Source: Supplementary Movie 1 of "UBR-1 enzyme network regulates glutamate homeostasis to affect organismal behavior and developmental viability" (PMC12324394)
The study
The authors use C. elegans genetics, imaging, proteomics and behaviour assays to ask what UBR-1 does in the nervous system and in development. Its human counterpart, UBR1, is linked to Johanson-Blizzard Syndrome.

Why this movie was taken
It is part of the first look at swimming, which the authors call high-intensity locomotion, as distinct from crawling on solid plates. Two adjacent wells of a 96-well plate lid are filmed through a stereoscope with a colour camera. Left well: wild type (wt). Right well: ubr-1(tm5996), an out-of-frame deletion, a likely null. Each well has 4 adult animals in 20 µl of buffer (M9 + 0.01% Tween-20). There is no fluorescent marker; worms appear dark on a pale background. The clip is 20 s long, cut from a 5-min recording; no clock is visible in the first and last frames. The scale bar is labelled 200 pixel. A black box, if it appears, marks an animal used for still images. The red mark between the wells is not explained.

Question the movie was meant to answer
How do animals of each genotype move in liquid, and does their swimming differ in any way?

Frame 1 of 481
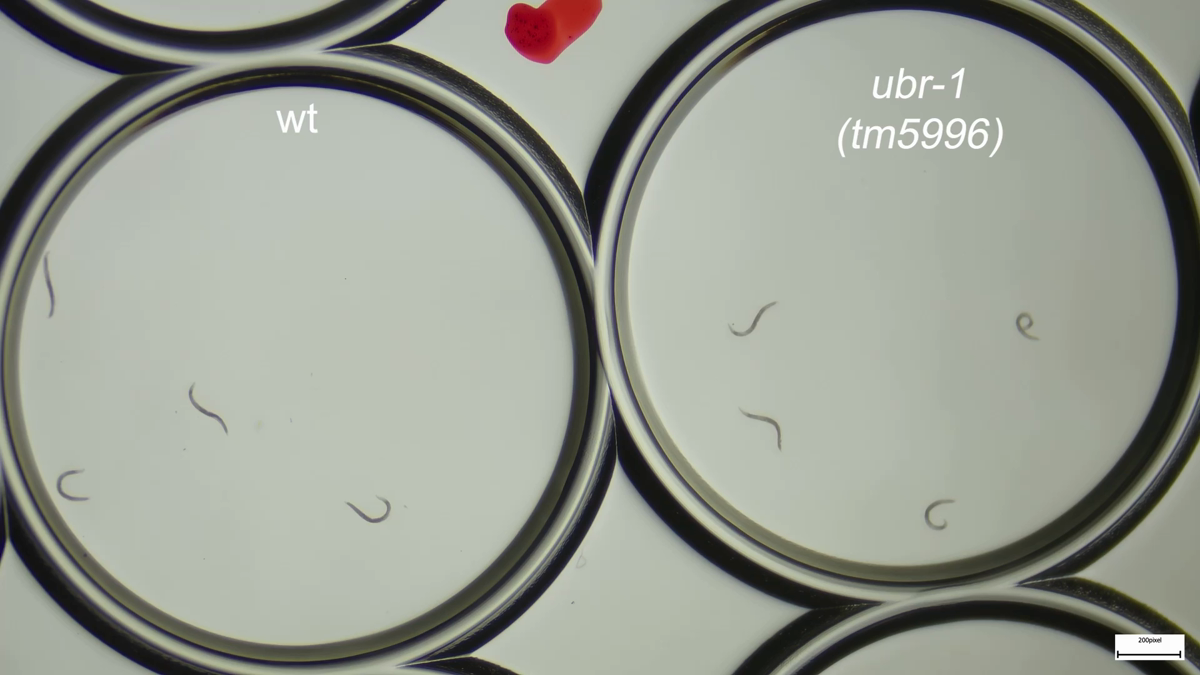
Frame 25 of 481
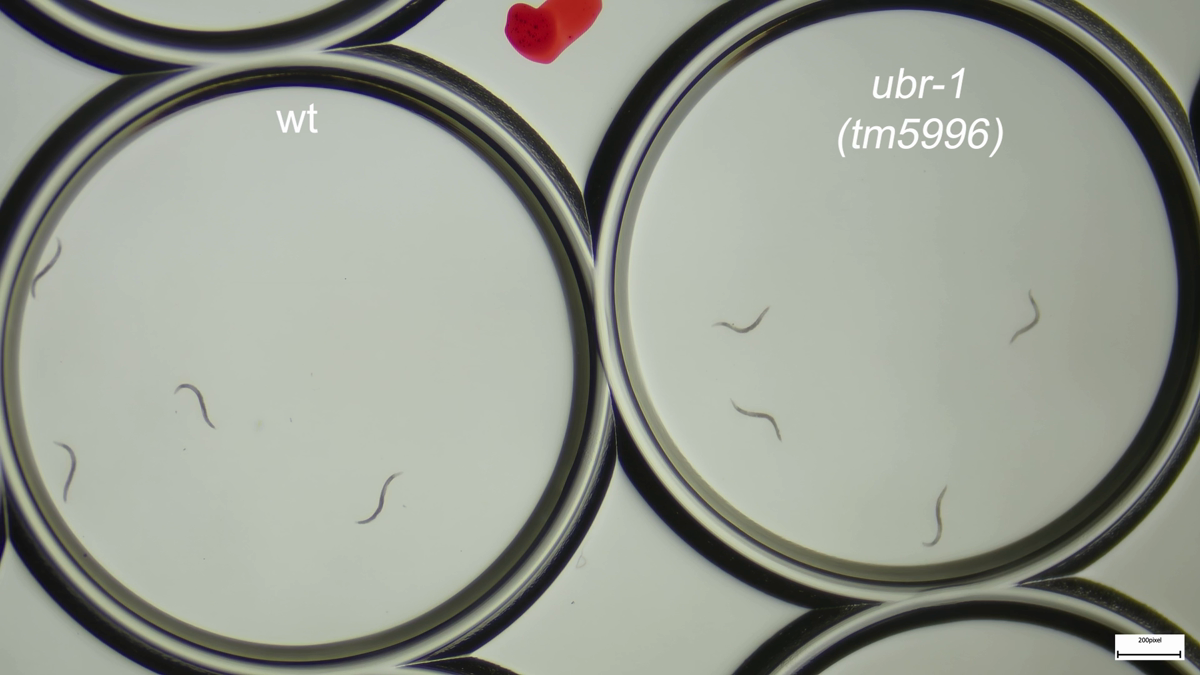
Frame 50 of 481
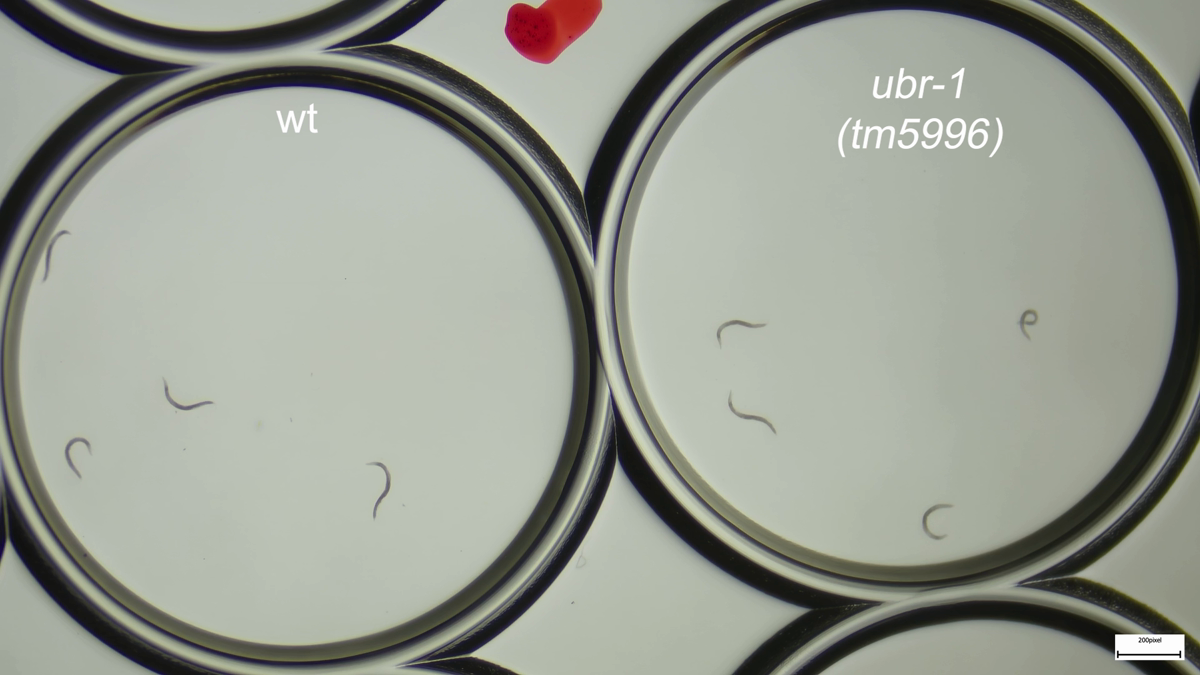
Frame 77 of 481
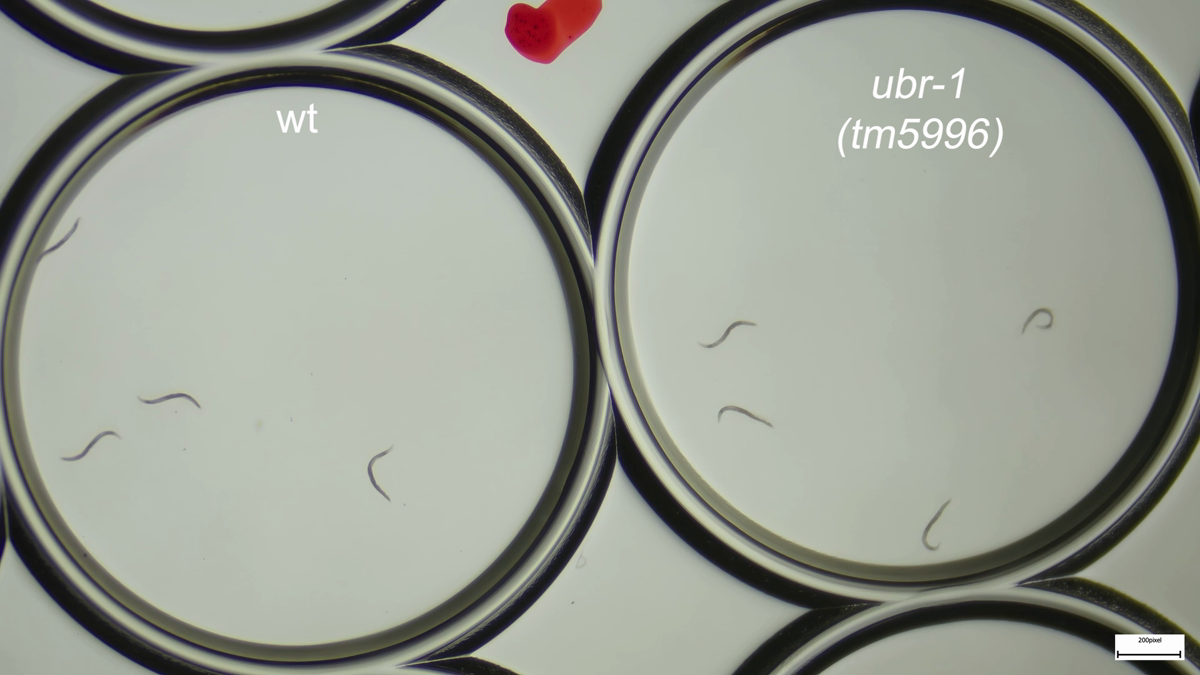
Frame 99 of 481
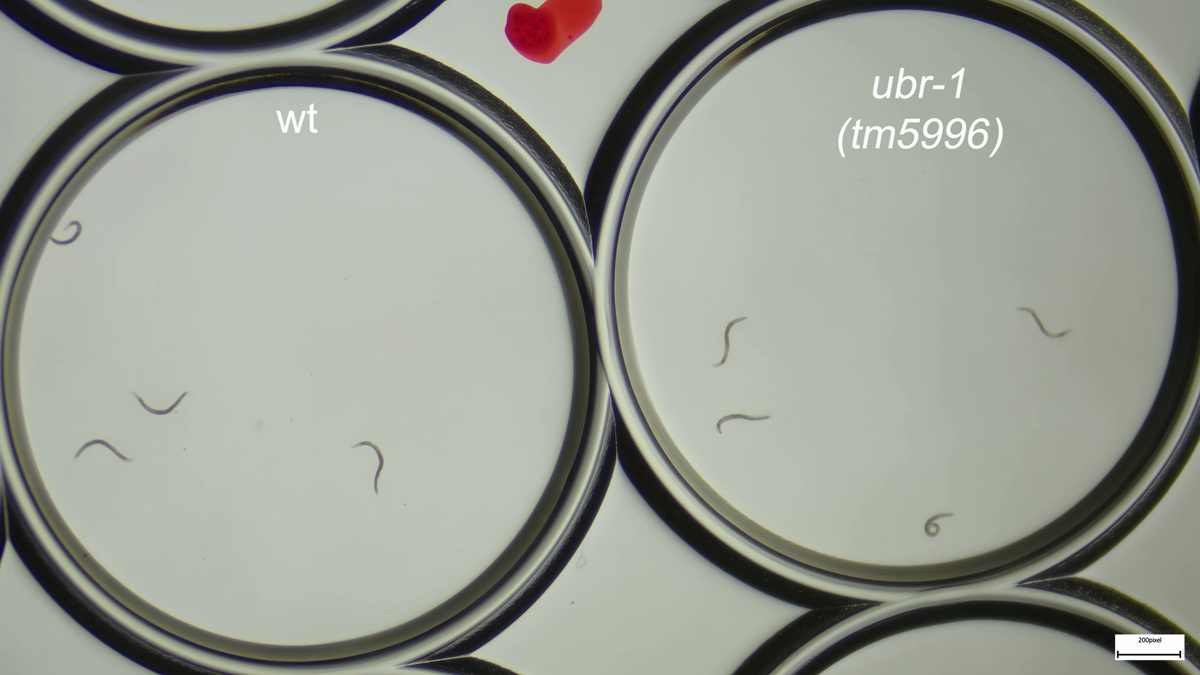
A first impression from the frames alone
Forward bends travel more slowly and fade more toward the tail in ubr-1. Measured for the notes and summary: bends take about 0.3 s in mutants against 0.2 s in wild type over the same stretch of body. Posterior bending is about 0.45-0.48 of anterior bending in mutants against 0.58-0.63 in wild type, with no overlap between animals. Typical cycles are 0.75-0.83 s against 0.62-0.67 s. Slow dorsal-ventral switching alone need not weaken the tail. Inference: relay through posterior B-type motor neurons, stretch feedback or posterior muscle response may also be weak. There are only four worms per genotype, in one recording, and the small body images limit curvature accuracy.

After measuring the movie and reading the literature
Mutant worms' swimming bends lag and fade tailward
In this clip, all four swimming worms lacking the ubiquitin ligase UBR-1 bend the front of the body as strongly as normal worms, but the bend reaches the tail later and weaker, and their slower strokes do not explain the delay.

First, what is missing: no neuron or muscle was imaged, wells were not swapped, and the crawling control has too few animals. The cause is therefore untested, and the second swimming movie does not reach significance alone.

A swimming worm throws its body into bends that start near the head and run to the tail. The supplied clip is Supplementary Movie 2; media-1 is Movie 1. In the supplied clip, 4 of 4 ubr-1 mutants fall outside the range of the 4 wild types: posterior bending is 0.51-0.57 of anterior against 0.65-0.76, and the bend takes 0.35-0.46 s against 0.21-0.29 s to cross the same 63% of the body. Anterior amplitude does not differ. In Movie 1 the group means point the same way, but only 1 of 3 scorable mutants lies beyond wild type on each measure, and one wild type has a mutant-like lag. Pooled within movie, p=0.002 for amplitude and 0.014 for lag.

The first reader proposed comparing strokes of equal frequency. The delay passes in both movies, although only two or three wild types supply enough such strokes. The amplitude loss passes in the main movie and not in Movie 1. In 8 of 8 wild types the phase lag shortens as strokes slow, so slow swimming should produce the opposite of what mutants show. A stricter threshold and synthetic pale worms rule out an obvious tracking cause.

The delay is about twice as large in the rear half as in the front (0.112 against 0.055 cycle at equal frequency), so it is graded, not confined to the tail. A larger held tail bend appears in the pooled data but vanishes at equal frequency in the main movie, and I do not rely on it.

The authors describe uncoordinated tail movement in swimming and mark a tail kink in Fig 1B. Figs 1, 2, 4, 5 and Supplementary Figs 2 and 3 show speed or stills, not the wave. The nearest other paper finds that ubr-1 loss synchronises A-class motor neurons in reversals and flattens the body, with forward bending little changed on plates. What remains new is a measured tailward slowing of the forward swimming wave.

Altered premotor drive is my preferred cause (about 45%), an inference from published work. A load-like gait shift or well effect (25%) and weak rear muscle (15%) remain open. The first reader's B-neuron or feedback mechanism is possible but untested. Imaging posterior A and B motor neurons in swimming mutants, with wells swapped and premotor rescue, would decide.

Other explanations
1. Slower switching alone: about 5%. Against: lag separates at equal frequency in both movies, and in 8 of 8 wild types lag falls as frequency falls. For: frequency explains part of the ratio (0.17 per Hz), and in Movie 1 the ratio is not separated at equal frequency.
2. Shift toward a crawl-like gait or higher load, including a well or fluid-depth effect: about 25%. For: load lowers frequency and wavelength in wild type (PMC4277086); the front half is also slightly delayed at equal frequency; mutants are always in the right well. Against: crawling worms have larger, not smaller, posterior ratios (moving wt 0.78-0.95).
3. Weak posterior muscle, stiffness or size: about 15%. Against size: mutants 73 and 80 px long still show it and mid-body width is similar. Muscle strength untested.
4. Reduced GABA inhibition: about 7%. For: GABA mutants swim slowly (PMC7986531). Against: UBR-1 not detected in GABA motor neurons.
5. Tracking artefact: about 3%. Against: checks.

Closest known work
PMC12324394 (source, opened): same mutant and movies; slow swimming and uncoordinated tail, shown by stills. Left as new: measured tailward delay and fading with normal anterior amplitude, and a delay that remains at equal stroke frequency.
PMC5931689 (nearest other, opened): ubr-1 reversals on plates have reduced curvature along the whole body and synchronised A motor neurons; forward bending mildly affected or unchanged. Differs: reversal, plates, loss not limited to the rear.
PMC11961118 (opened): ubr-1 plate speed and body length normal without drug; no swimming wave in passages read.
PMC5780042 (opened): several forward rhythm generators; vab-7 mutants with disrupted DB neurons have paralysed tails. Same kind, other gene.
PMC7986531 (opened): GABA mutants swim slowly; no posterior-only delay in passages read.
PMC4277086 (opened): frequency and wavelength fall with load in wild type.

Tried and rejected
Rejected: frequency alone; pale or thin bodies fooling the tracker; body length. Withdrawn after checking: a delay confined to the rear half (the front is also delayed at equal frequency) and a held tail bend as an established part of the effect. A tracker head-tail flip at the wall (main 7, near frame 245) and apparent backward swimming in mutant main 4, frames ~125-245, are excluded; wild types in media-1 also have tail-first windows. Crawling, animals with clear strokes: ratio 0.94, 0.95, 0.82, 0.78 (wt) v 0.73, 0.87 (ubr-1); lag 1.04-1.14 v 1.13-1.16: slight difference in the same direction, too few animals to show whether the effect is swimming-specific. Fits at 0.20 Hz sit on the search floor and were discarded.

